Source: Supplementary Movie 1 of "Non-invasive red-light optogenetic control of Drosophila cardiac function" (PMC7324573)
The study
The authors express light-sensitive opsins in the fly heart, illuminate intact animals with a red LED (617 nm), and image the heart at the same time by optical coherence microscopy (OCM, label-free, near-infrared light) at several developmental stages.

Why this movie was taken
It is the larval example for ReaChR, a red-shifted excitatory opsin expressed in the heart (UAS-ReaChR; 24B-GAL4). Top: greyscale OCM cross-section of the living larva, labelled "Larva"; brightness is back-reflected light, not a fluorescent marker. The paper's larval recordings are from the posterior heart. Scale bars 20 µm. Bottom: a plot that fills in as the movie runs, with time (0 to 10 s) against "Dimension-Z" (µm), apparently the heart's size along the depth axis (black); the red trace marks the red-light pulses, a train at 4.5 Hz with light-off periods before and after. OCM frames were taken at about 130 per second.

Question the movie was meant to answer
Does pulsed red light affect the beating of a ReaChR larval heart, and if so, how?

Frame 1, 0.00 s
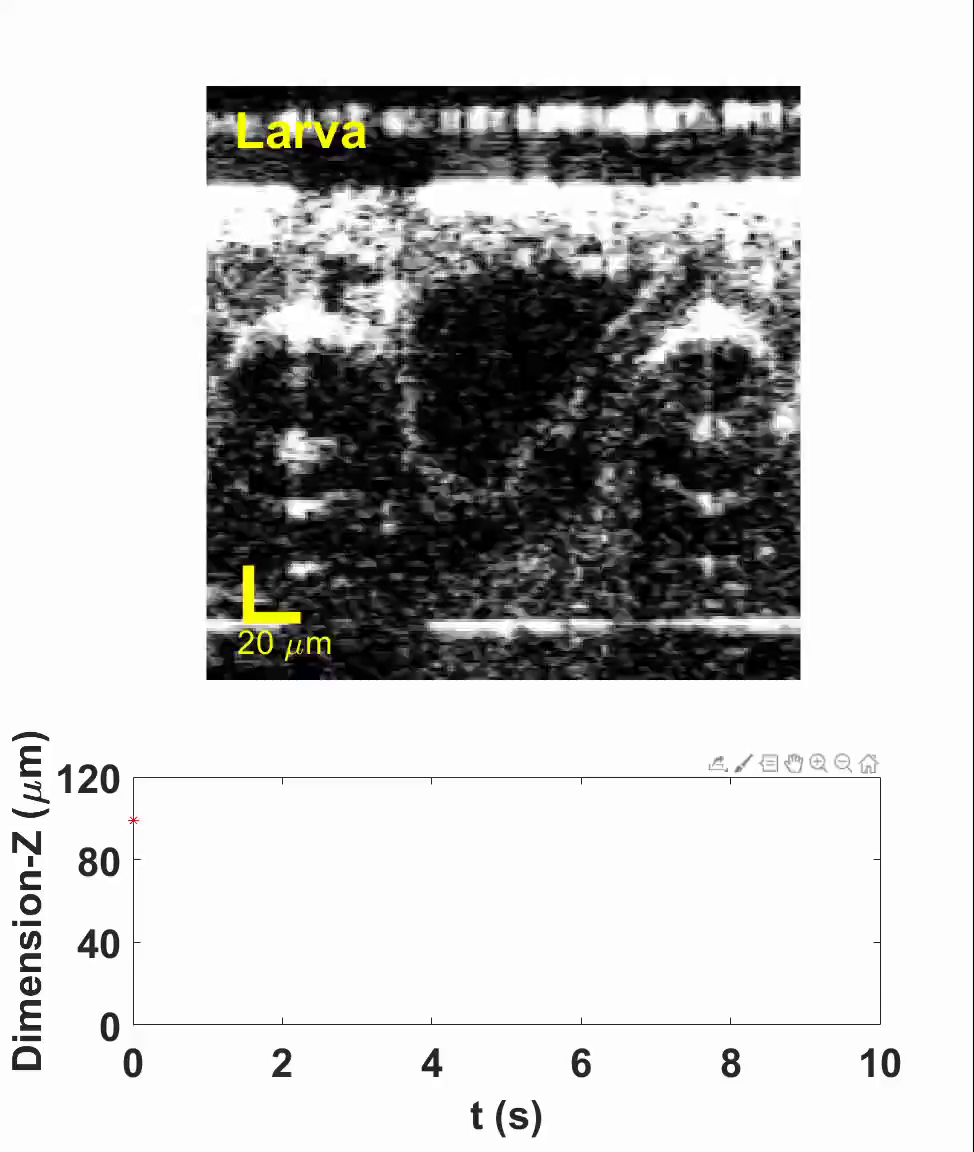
The larval heart is the posterior chamber of the dorsal vessel, a tube with a single-layered wall of cardiomyocytes, hung beneath the dorsal body wall and open to the body cavity through valved ostia. It is known to be myogenic: pacemaking begins in the muscle itself, calcium entry drives contraction, and relaxation, helped by elastic suspension and alary muscles, refills the tube with hemolymph that is then pumped toward the head.

Here the lumen is the large dark space under the strongly reflecting cuticle and epidermis, dark because hemolymph scatters little light, with the thin wall as a faint rim tapering ventrally. The bright caps on either side, each with a ladder of echoes below, are probably the air-filled dorsal tracheal trunks.

ReaChR is a light-gated cation channel, so each red pulse should depolarise the cardiomyocytes. If this reaches threshold before the native pacemaker fires, the 4.5 Hz train could capture the rhythm. 24B-GAL4 also drives in other muscle, so body-wall twitches are possible.

The heart now looks relaxed and filled, roughly 70–80 µm deep by the scale bar, so probably at or near diastole. The protocol starts with the light off, so this should be its unstimulated state, but one frame cannot give its rate or regularity.

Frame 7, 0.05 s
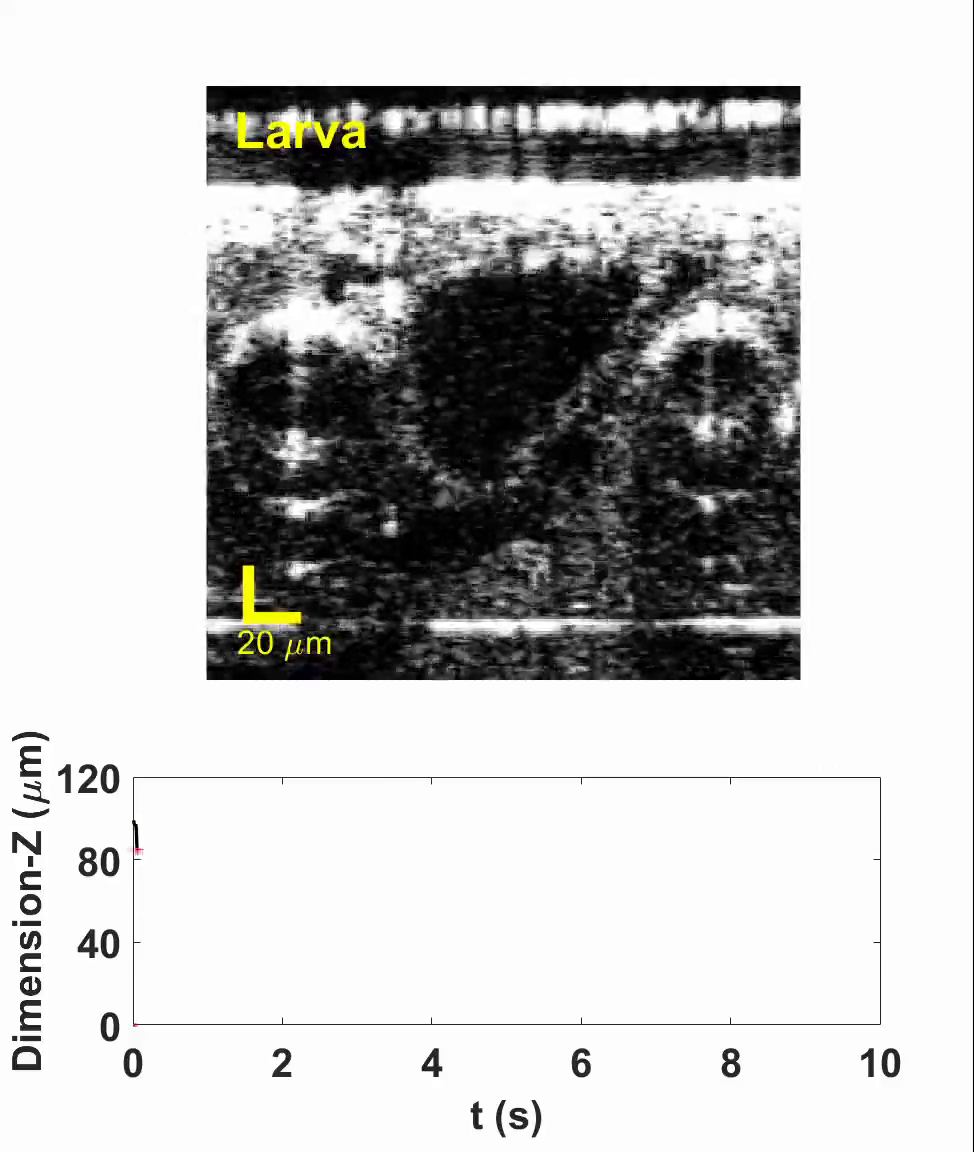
The heart appears to be entering systole: the plotted depth falls from about 98 to 85 µm within roughly 0.05 s, slowly at first and then steeply. That timing fits cardiomyocytes that have just depolarised and are now shortening together as calcium activates their myofibrils. In the cross-section the change is subtler. The lower part of the tube narrows toward its ventral tip and its lateral wall there becomes less distinct, while the dorsal part stays wide, so the chamber is still far from empty.

The presumed tracheae and cuticle hardly move, which argues for contraction of the heart itself rather than a body-wall twitch. With no light pulse evident so far, this is probably a spontaneous, pacemaker-driven beat, although one partial stroke cannot establish a rhythm.

The plot's starting value exceeds the lumen seen in the section, which is just under 80 µm deep and has barely shortened yet. The trace therefore probably overestimates the filled heart here; its timing is more trustworthy than the size of this first drop.

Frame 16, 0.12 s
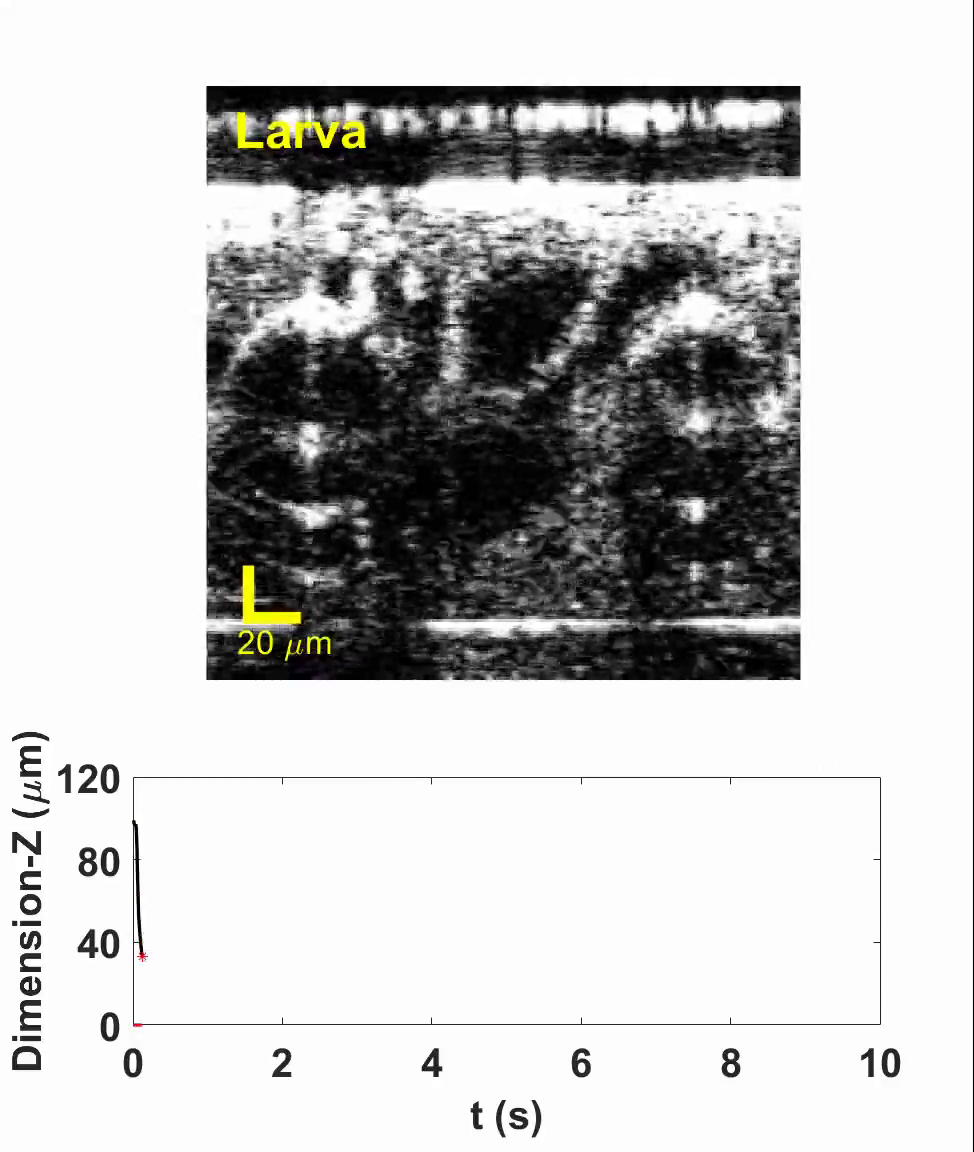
The heart is now deep in systole. The cardiomyocytes shorten around the tube, squeezing the lumen both inward and dorsally, and the plotted depth drops from about 85 to 33 µm. In the section the lumen falls from just under 80 to about 40 µm, so it is roughly half its filled depth. Most of the fall comes early, to about 50 µm within some 20 ms. The wall then slows, probably because the myofibrils lose force as they shorten. The trace is still edging down, so peak systole may not be reached.

The dorsal side stays anchored beneath the body wall while the ventral wall rises toward it. The wall looks thicker and brighter, as expected when muscle of fixed volume shortens, though its changing angle to the beam could contribute. The space vacated below is dark, probably hemolymph-filled body cavity.

The presumed tracheae, nearly still earlier, shift slightly toward the midline from both sides, which suggests the heart tugs on its neighbours rather than the larva moving. The light trace remains at zero, supporting a pacemaker-driven beat.

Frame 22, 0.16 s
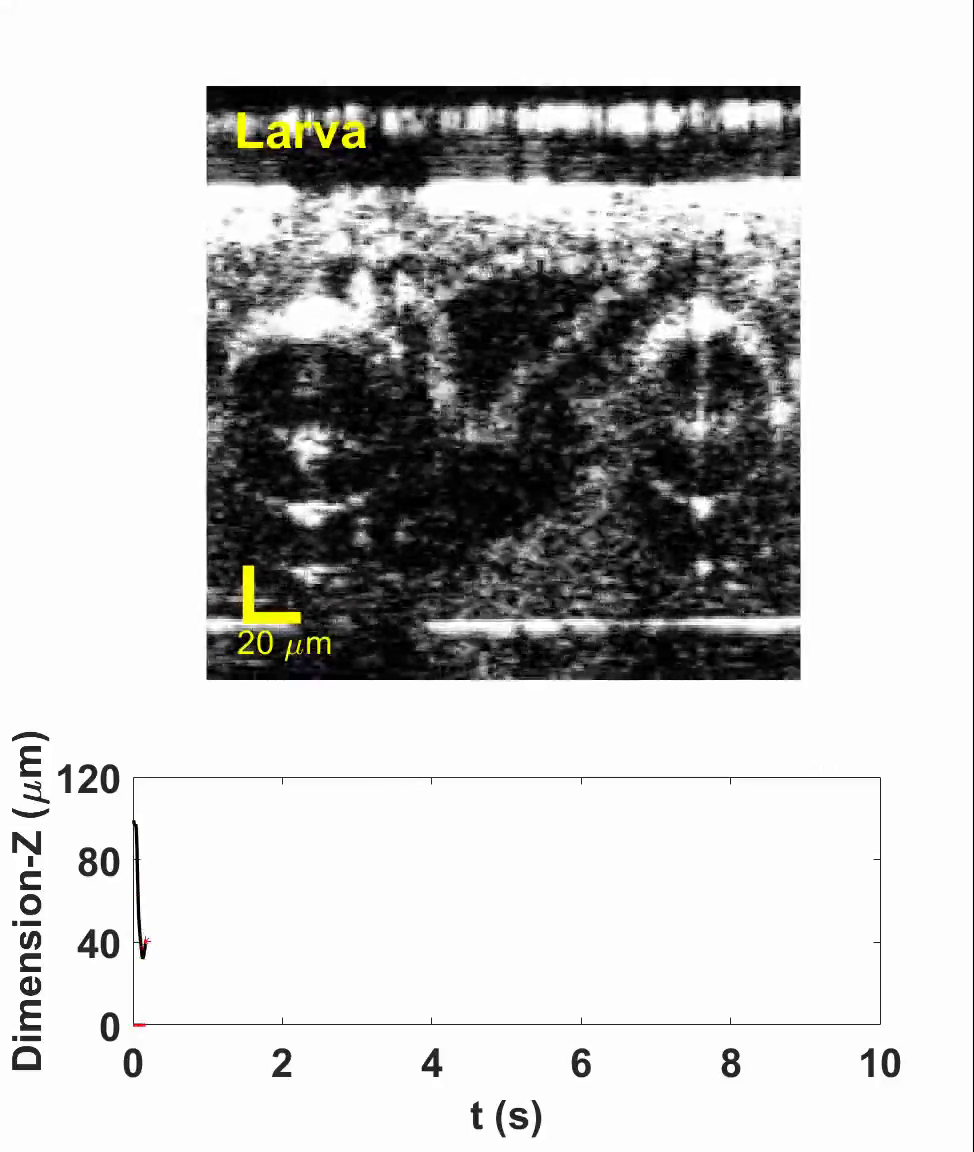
The heart has passed peak systole and started to relax. Its plotted depth bottoms out near 32–33 µm at about 0.13 s, then climbs to about 40 µm. Judged from the section, this stroke roughly halved the lumen. The turnaround has almost no plateau, which suggests that calcium is cleared from the cardiomyocytes quickly, probably mainly by SERCA pumping it back into the sarcoplasmic reticulum, so that cross-bridges detach and force falls.

The ventral tip descends again and the lateral walls move apart, widening the lumen into a funnel, while the wall looks more diffuse and less bright, consistent with muscle lengthening. The presumed tracheae ease slightly away from the midline, supporting the idea that the heart had been tugging on them. Elastic recoil of the suspension probably drives this expansion, drawing hemolymph in through the ostia, though neither valves nor flow are visible here.

The light trace is still at zero, so contraction and early relaxation both occurred without stimulation.

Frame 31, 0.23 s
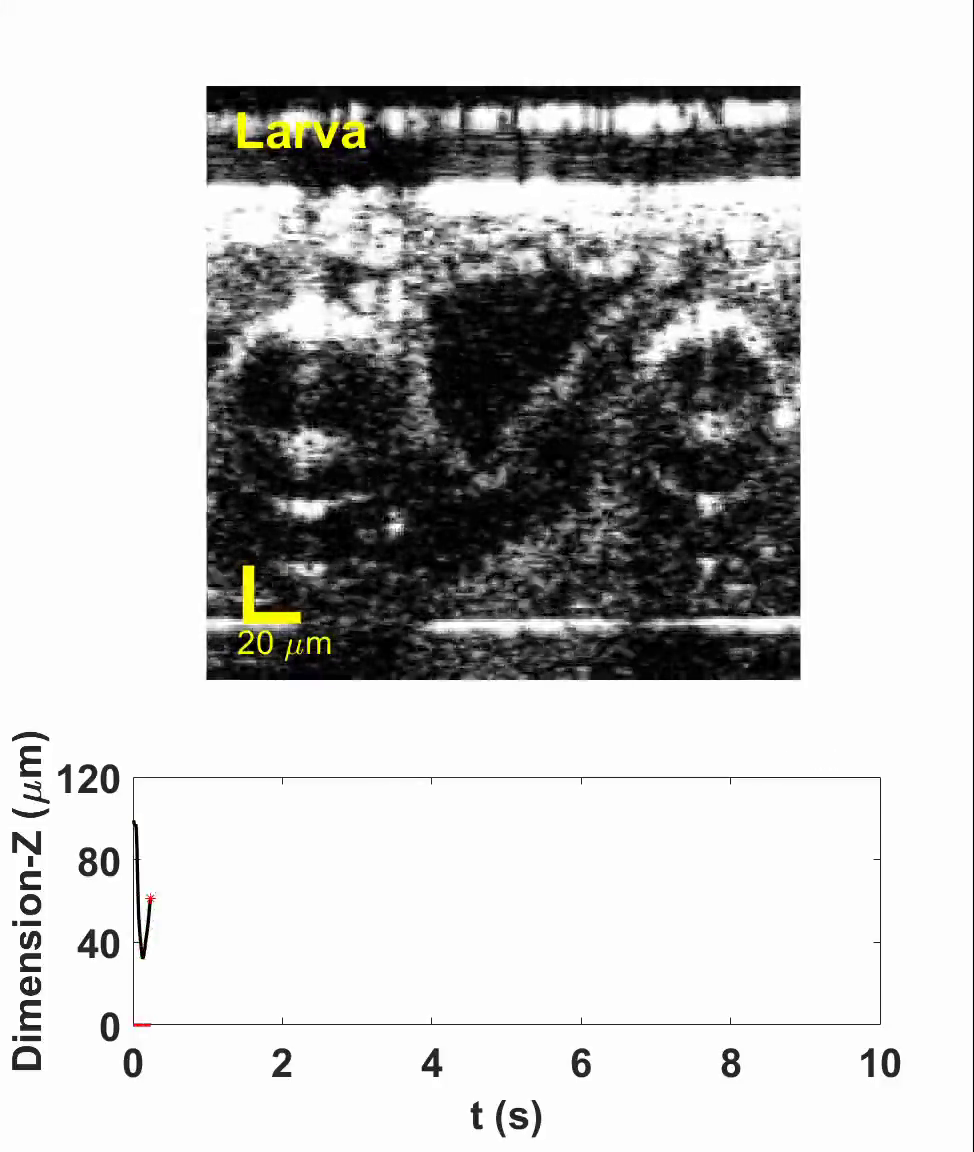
The heart is well into diastole, refilling at a fairly even pace. Its depth rises from about 40 to 61 µm, and in the section the lumen has already regained roughly three quarters of what it lost in systole. At roughly 0.3 µm per ms, this is several times slower than the steepest part of the contraction. That asymmetry fits active cross-bridge force driving emptying, while refilling depends on waning muscle tension and probably on recoil of the elastic suspension, against the resistance of hemolymph entering the ostia.

The ventral wall descends and the side walls spread, turning the lumen into a broader V, while the dark gap beneath the heart narrows. This is what volume exchange with the body cavity would produce, though flow itself is not visible. The wall is now a thin, sharper rim despite continued lengthening, so its earlier diffuseness may partly have been motion blur rather than muscle stretching.

The light trace remains at zero, so this refilling is also unstimulated.

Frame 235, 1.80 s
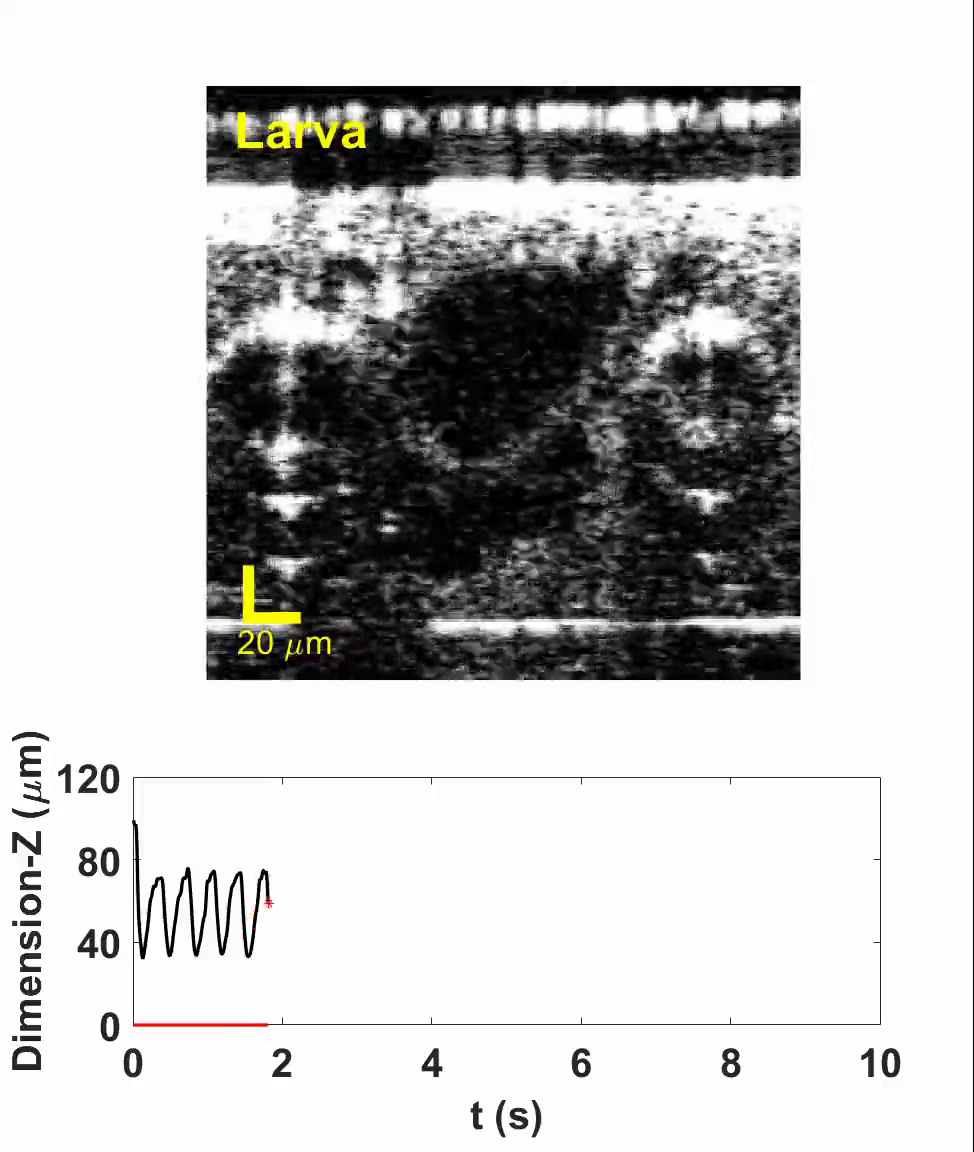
The unstimulated heart is now established as a regular pump. Five successive troughs come about 0.35 s apart, near 2.8 Hz, with the light trace still at zero, which supports a steady myogenic pacemaker. Contraction takes about 0.12 s. Refilling takes about 0.2 s, fast at first and then slowing near full depth, as expected if recoil weakens and the wall approaches its resting length; the first 30 µm returns in 0.11–0.14 s. At this moment a new systole has begun: the ventral wall is rising and rounding as depth falls from about 75 to 59 µm.

Each beat cycles between roughly 71–76 and 33 µm, a shortening of about 55%. The opening value of 98 µm is not repeated, although the filled heart looks no smaller in later beats, so it was probably a tracking error rather than a fuller chamber.

This baseline sits well below 4.5 Hz, so any capture should show as a beat interval shortened to about 0.22 s.

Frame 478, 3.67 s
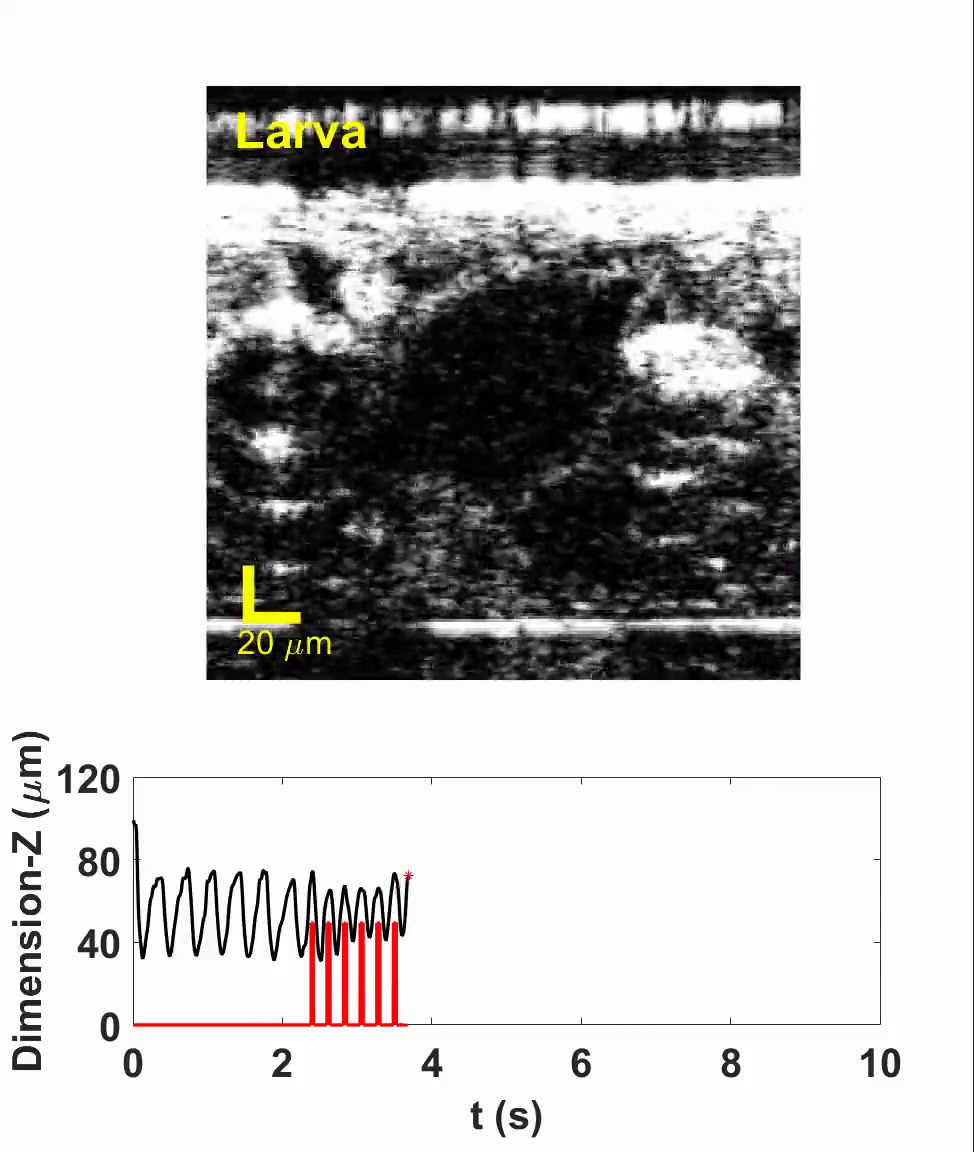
The heart now follows the light. Red pulses begin at about 2.4 s, and its beat interval drops from about 0.35 to 0.22 s, the capture predicted earlier. All six pulses are followed one-to-one by a contraction, narrowest about 0.13 s after pulse onset, and by now the chamber has nearly refilled from the latest. This fixed timing suggests that ReaChR current brings the cardiomyocytes to threshold before the slower native pacemaker fires.

The surroundings answer the first pulse too. Within about 0.25 s one presumed trachea sinks some 9 µm away from the cuticle, which stays still, and it remains down between beats. The contracting heart, until now a V hung from the dorsal body wall, becomes a ring whose dorsal wall also pulls inward. Light-driven body-wall or alary muscle could do this: 24B-GAL4 is known to act in body-wall muscle (PMC6789470), and alary muscles join the heart's matrix and loop around tracheal branches (PMC10822924).

Paced strokes become shallower. Troughs rise from about 32 to 43 µm and most peaks sit near 66 µm, so shortening falls to roughly 40%. Less filling time or incomplete calcium recovery may contribute, but the changed geometry could also alter the measured depth.

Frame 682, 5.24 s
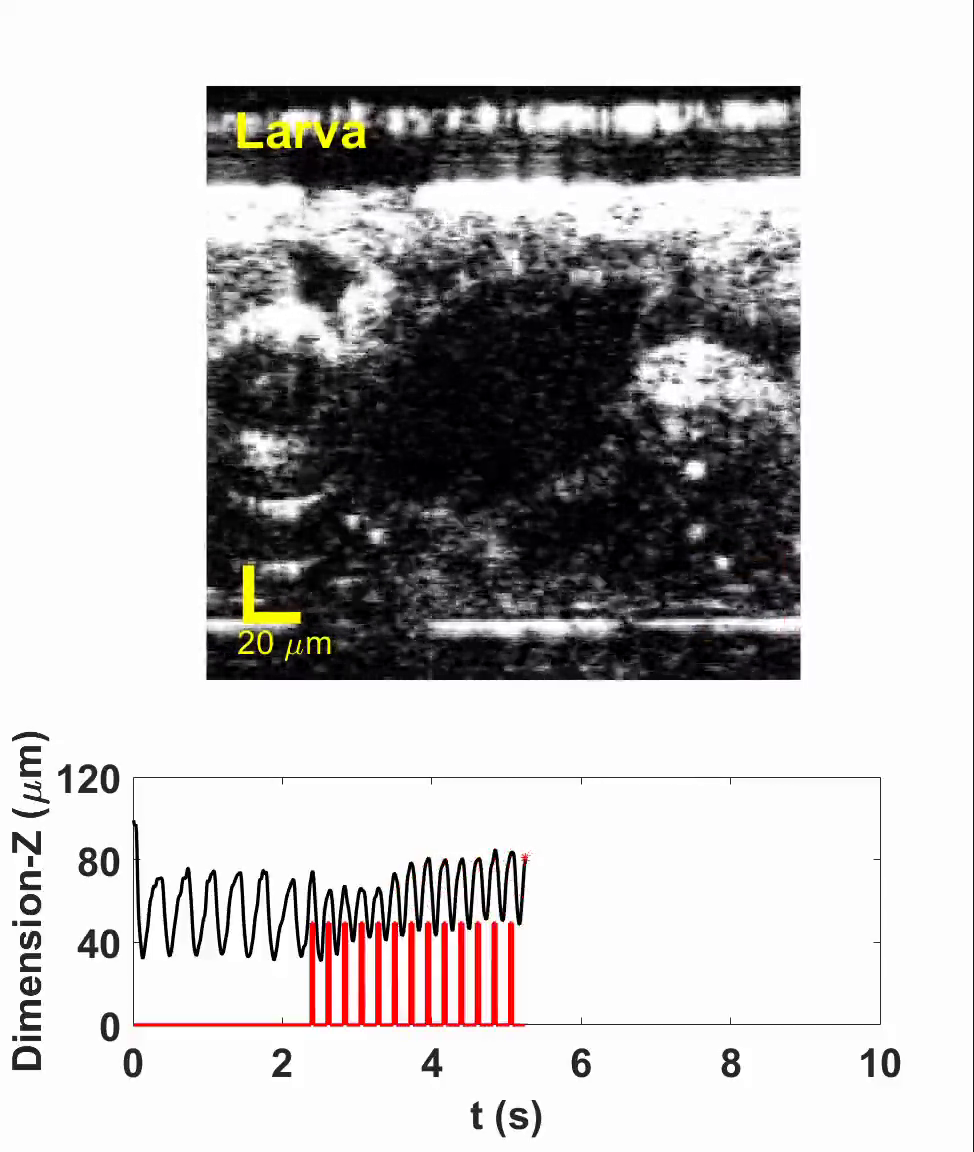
The light keeps control of the heart: seven more pulses each bring one contraction, so capture now holds for all 13 with no dropped beat. In the latest beat the wall stays wide while the light is on, closes over the next 90 ms or so into a thick ring, then reopens almost fully within about 80 ms, before the next pulse is due. Repolarisation and calcium removal are evidently fast enough for 4.5 Hz.

The heart's working range has shifted instead. Filled depth climbs from about 66 to 80–84 µm, above its unstimulated level, and the troughs rise to about 50 µm. Stroke recovers to some 34 µm, still only about 40% shortening. My suggestion that short filling time limits the paced strokes therefore looks weak. More residual hemolymph after weaker systoles, or greater inflow, could enlarge the chamber. However, the presumed trachea beside it sinks steadily a further 5–6 µm, with little ripple from beat to beat. That slow drift looks like sustained tension in neighbouring muscle, so a stretched heart or a shifted section remains possible.

